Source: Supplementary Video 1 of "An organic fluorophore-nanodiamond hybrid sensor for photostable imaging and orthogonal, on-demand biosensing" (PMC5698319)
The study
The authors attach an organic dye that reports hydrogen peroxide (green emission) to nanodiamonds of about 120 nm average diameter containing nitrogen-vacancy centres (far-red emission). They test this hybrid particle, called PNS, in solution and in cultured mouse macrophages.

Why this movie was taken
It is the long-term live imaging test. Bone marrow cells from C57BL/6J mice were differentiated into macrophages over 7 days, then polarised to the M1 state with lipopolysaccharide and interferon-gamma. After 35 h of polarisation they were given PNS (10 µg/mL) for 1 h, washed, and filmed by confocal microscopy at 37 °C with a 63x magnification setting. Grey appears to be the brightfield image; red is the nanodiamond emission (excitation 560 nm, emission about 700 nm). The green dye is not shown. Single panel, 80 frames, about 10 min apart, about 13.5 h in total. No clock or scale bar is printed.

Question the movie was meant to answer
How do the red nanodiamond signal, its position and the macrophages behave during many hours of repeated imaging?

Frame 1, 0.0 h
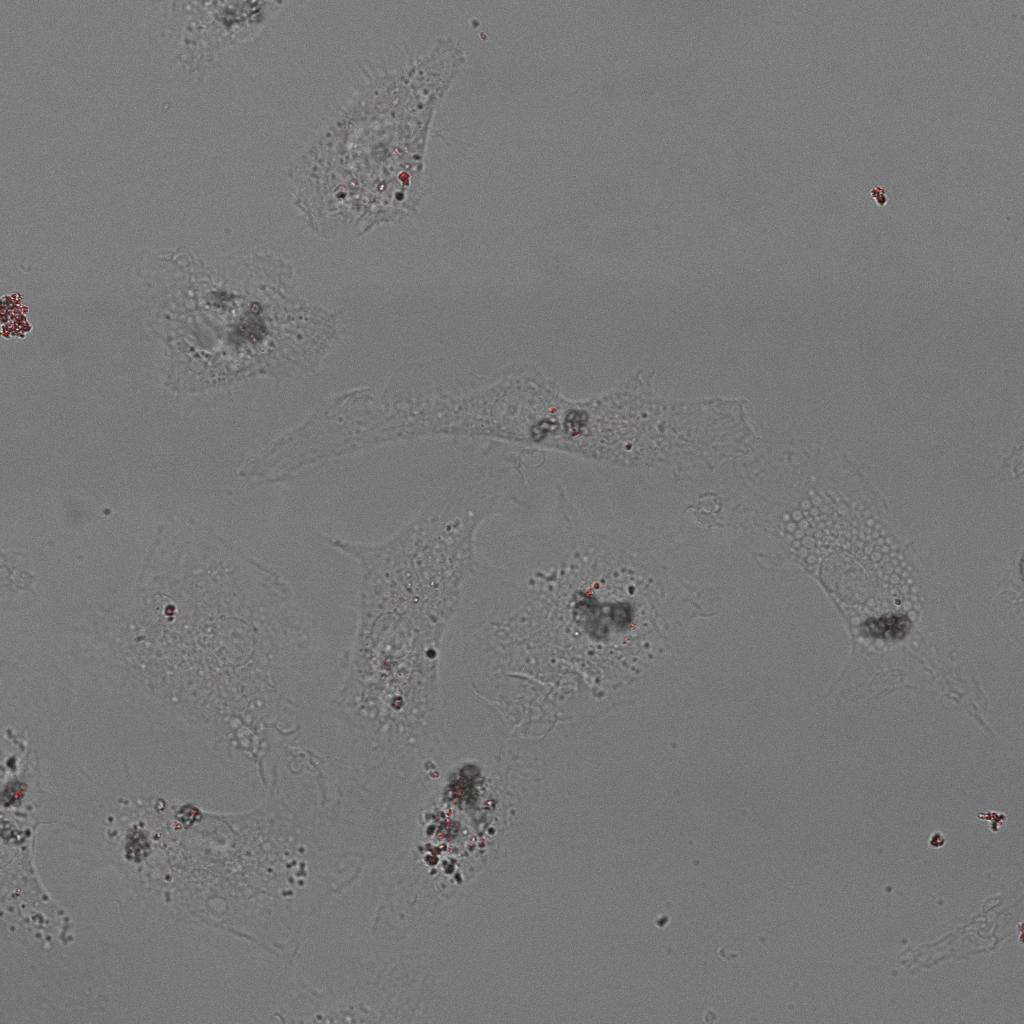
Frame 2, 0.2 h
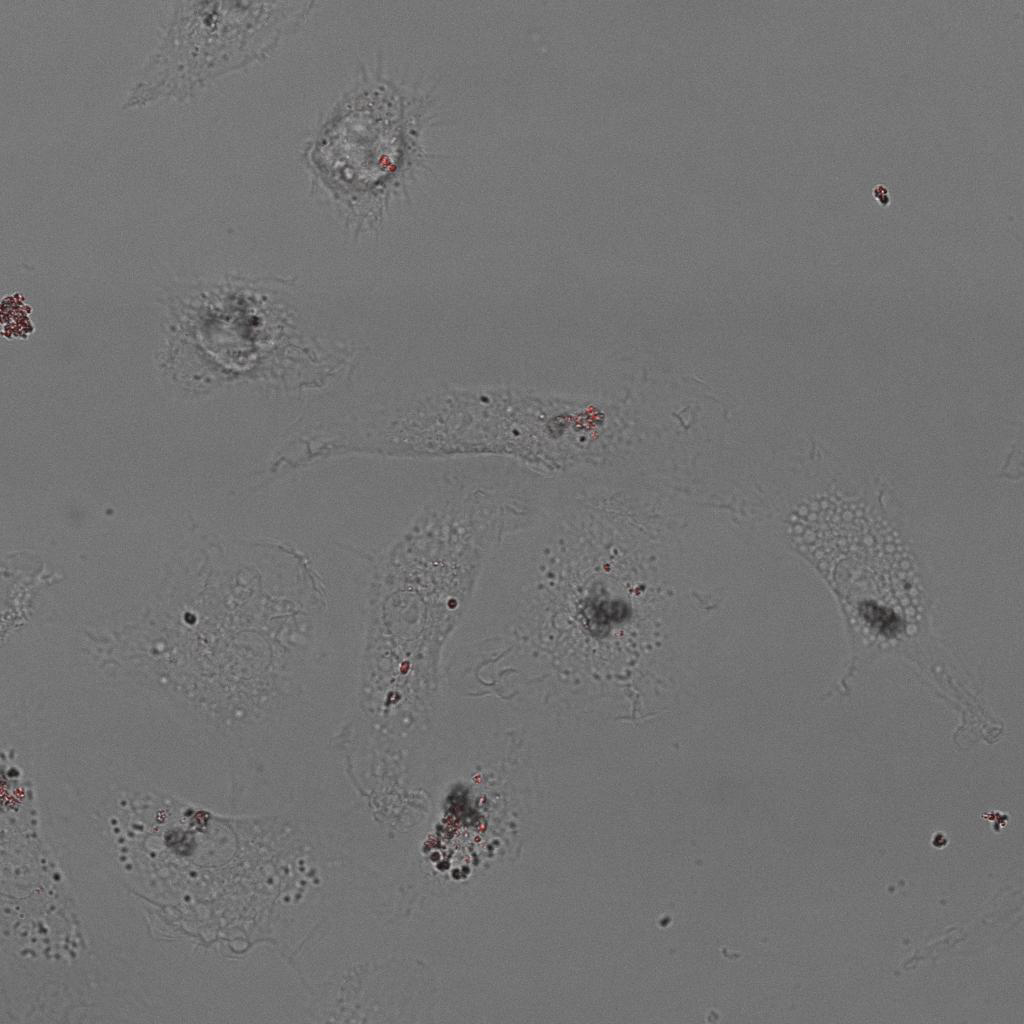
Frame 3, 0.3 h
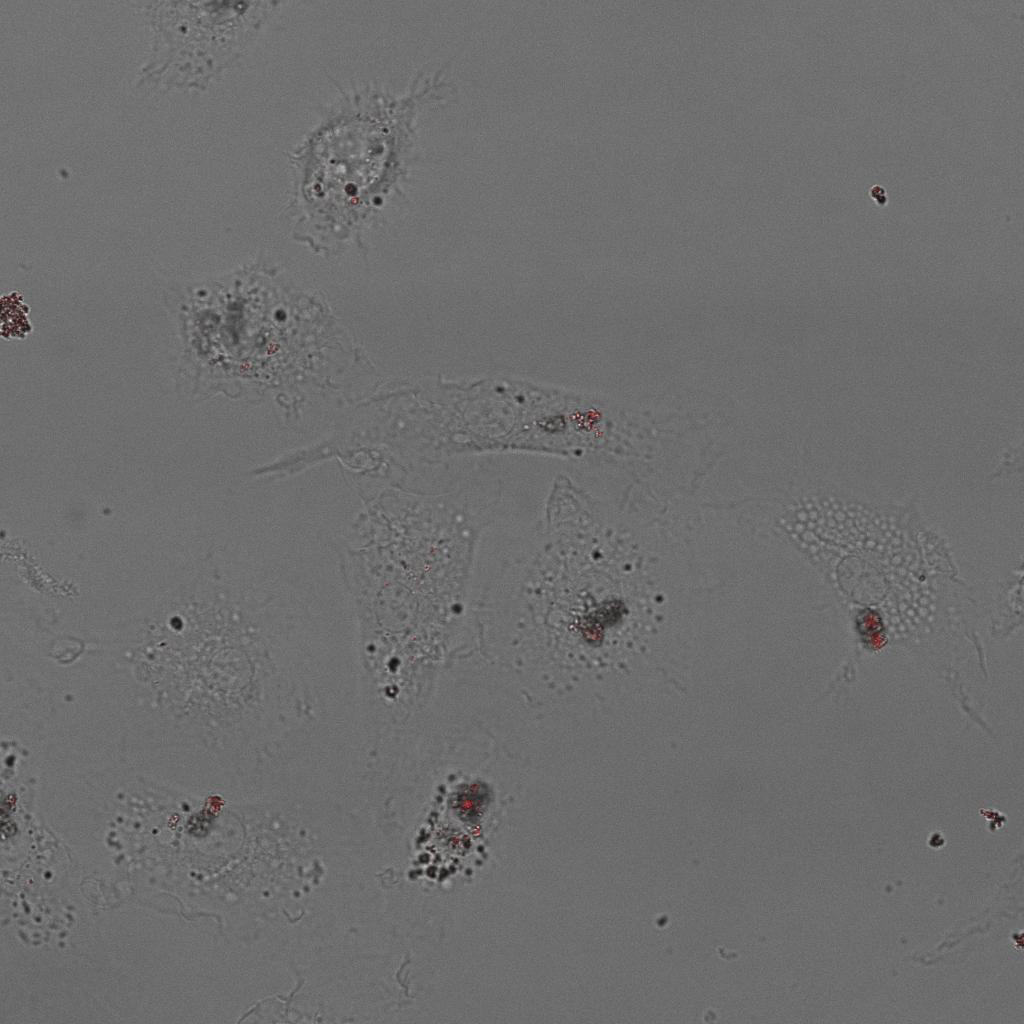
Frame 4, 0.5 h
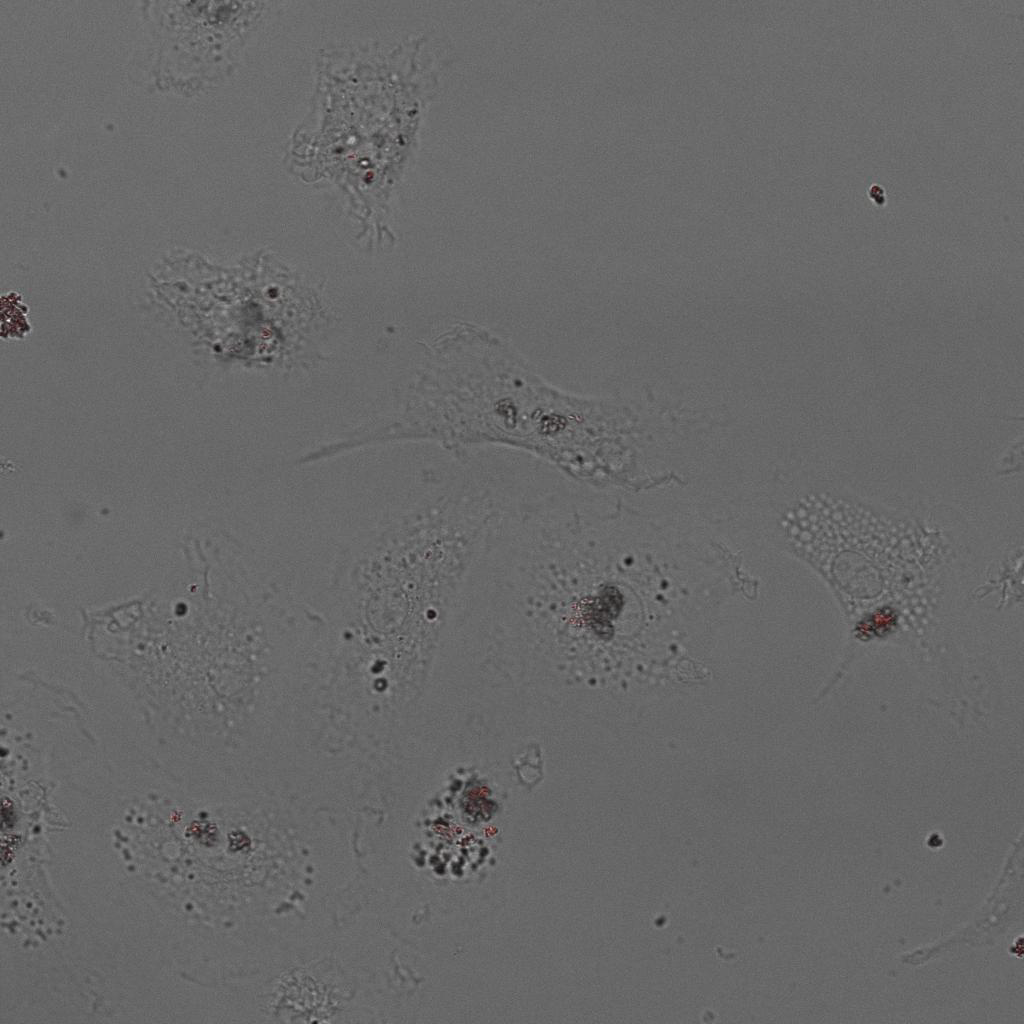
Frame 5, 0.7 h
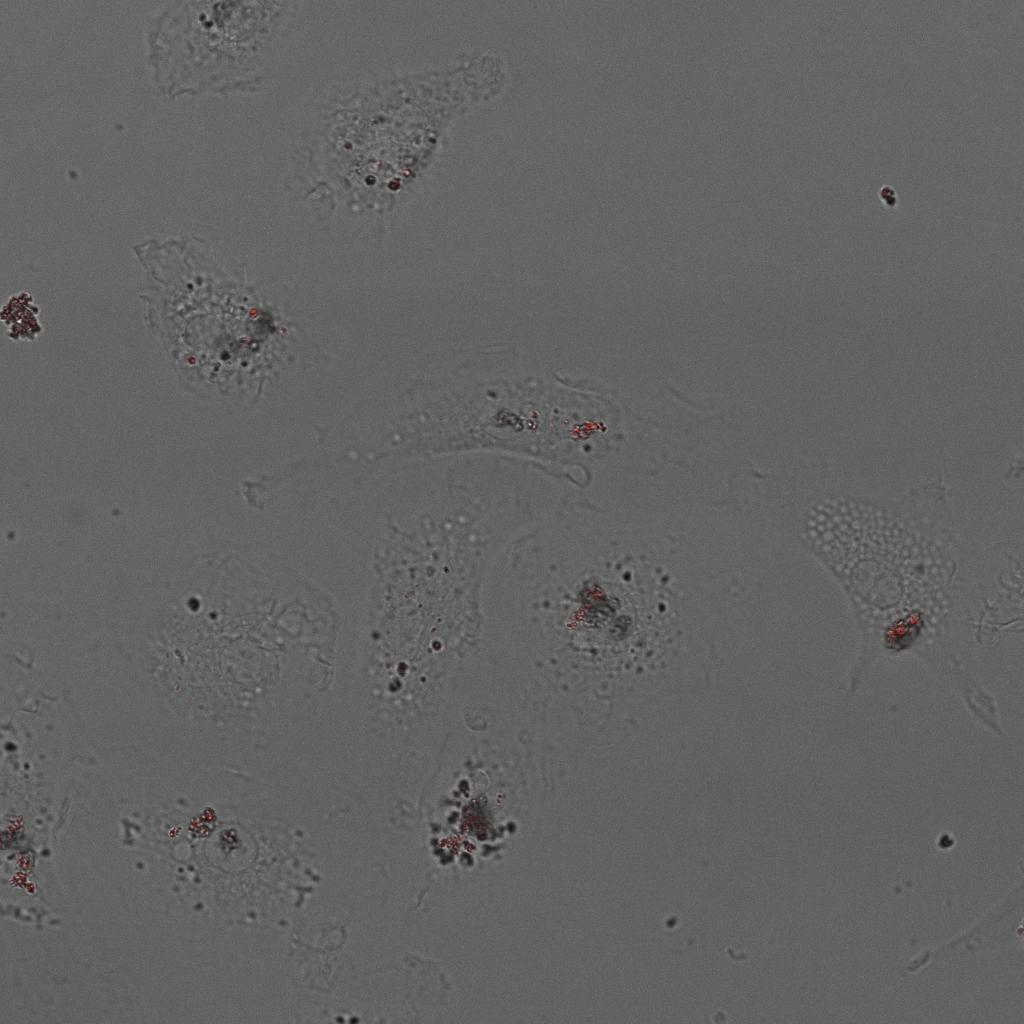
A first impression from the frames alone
Nanodiamond clusters may show three optical states that give the sign of their depth, with late dark cargo lying below rather than above the plane. Seen: non-emitting cargo has two looks, solid dark or pale and blurred, and emitting cargo is often grainy. Small substrate clusters turn solid dark as they dim in the first 0.5 h. The substrate chain is solid dark while lying still and emits when a cell drags it. The long cell's pale granular body emits at the margin at 12.8 h, then is solid dark outside the cell. Established: refractile particles change brightfield contrast on opposite sides of focus. Inference: solid dark may mean below the plane and pale blurred above it. The late dark bodies in the central and lower-left cells would then have moved basally, which competes with the notes' idea that cargo rose out of the plane. Packing density could also set the contrast.

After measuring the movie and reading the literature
Brightfield look may show nanodiamonds above or below focus
In this movie clumps of nanodiamonds probably look pale above the focal plane, glow red in it and look solid black below it, so the clumps that turn black late in 2 of 7 measured cells have more likely sunk than risen.

The test that would settle this, a z-series of clusters at known depth, cannot be run here, and two checks came out against a simple reading: pale-body counts do not follow the glass focus reference, and dark-body counts follow it only before detrending.

Macrophages that have eaten nanodiamonds carry clumps whose red glow comes and goes. Confocal red is collected only near the focal plane, so a clump without red could lie above or below. The first reader proposed that brightfield tells which: solid dark below, pale and blurred above.

The looks are real. Non-emitting bodies fall into a dark and a pale group with a sparse gap, and emitting bodies fill the gap, although they overlap both. The extra grain of emitting bodies may partly be the overlay.

The sign has an internal clue. In the first six frames 3 of 3 tracked glass clusters lost red, while red rose clearly in 4 of 8 cell regions, slightly in 1, was flat in 2 and fell in 1. A plane rising off the glass explains most of this. The glass clusters left behind became solid dark; the vacuolated cell's pale body lit up. Later the right-hand cluster still darkens when an independent cluster dims. The chain emits while it lies still, in frames with high glass red, so dragging is not needed. Contrast reversal through focus is established for small transparent objects.

Late in the movie large bodies in the central and lower-left cells turn solid dark. This is 2 of 7 measured cells; the vacuolated cell shows none and the dense cell's dark area falls. The plane also creeps, and a spot near the central cell was slightly darker late. Matching on the glass clusters, or separately on that spot, leaves the change intact: in the spot match, dark area in 0 of 8 early and 12 of 12 late frames in both cells. Drift or tilt is therefore less likely but not excluded, because no match holds every reference equal. Sinking is favoured over rising. Whether cargo was transported or the cell flattened is unknown.

The paper reports constant red measured in three central z slices and does not discuss cargo height. The other movie has no brightfield. The optical rule is known (PMC3928359); its use for nanodiamond cargo was not found in a limited search. The practical point is a caution: in a thin slice, lost red need not mean lost particles.

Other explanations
1. Late dark cargo rose above the plane (about 12%). Against: glass clusters, which are the lowest objects, take the dark look with halo when their red falls; bodies inferred above are pale.
2. Density or size sets the look (about 12% as sole cause). For: core brightness correlates with area in non-emitting bodies (rho 0.57). Against: A and C, apparently rigid, change look with focus; gap persists at 400-700 px.
3. Focus drift or tilt alone explains late darkening (about 25%). For: B falls from 17,476 (frames 31-40) to 9,644 (71-80, including one zero at frame 80); lower-left red follows B (rho 0.59); whole-field dark counts follow B; the local spot darkens. Against: the change survives matching on B and A and separately on the local spot, and is not shared: vacuolated cell dark area 0 to 0, dense cell falls 919 to 458, second cell 179 to 110. No single match holds both references equal, and the spot's identity and depth are unknown.
4. Cell flattening rather than cargo transport: not separable; compatible with the best explanation.
5. Non-fluorescent or bleached bodies. Against: C and central bodies switch from emitting to dark; the chain regains red.
6. Display or lamp dimming: excluded as cause by background normalisation.

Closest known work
Nearest: PMC3928359 (passages opened). The brightfield point-spread of a 100-nm bead reverses sign through focus, and coverslip debris going from mainly bright to mainly dark locates the coverslip. Same principle; it used a calibrated stage and no nanodiamonds or cell cargo. Left as new: application to NV-nanodiamond clusters in macrophages with confocal red marking the in-focus state, and the late shift in 2 cells.
PMC6065389 (passages opened): brightfield z-profiles classify structures; needs z-stacks.
PMC8292973 (passages opened): nanodiamonds tracked in HeLa by confocal refocusing; depth from fluorescence.
PMC5719076 (passages opened): in macrophages large phagosomes move persistently to the nucleus; lateral, not axial.
PMC7202940, PMC4630642 (search results only): axial tracking of beads or emitters by diffraction pattern.

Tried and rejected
First crops missed most glass clusters, redone. Cell red against glass red over the whole movie is not opposed (rho 0.23), so the sign rests on frames 1-6 and on glass-cluster contrast. Single-frame comparison (1 v 6) shows red falling in central and top cells; averages used instead and all 8 regions reported. Detrended dark counts and pale counts failed to follow the glass reference. One analysis stopped on an error and was repeated.

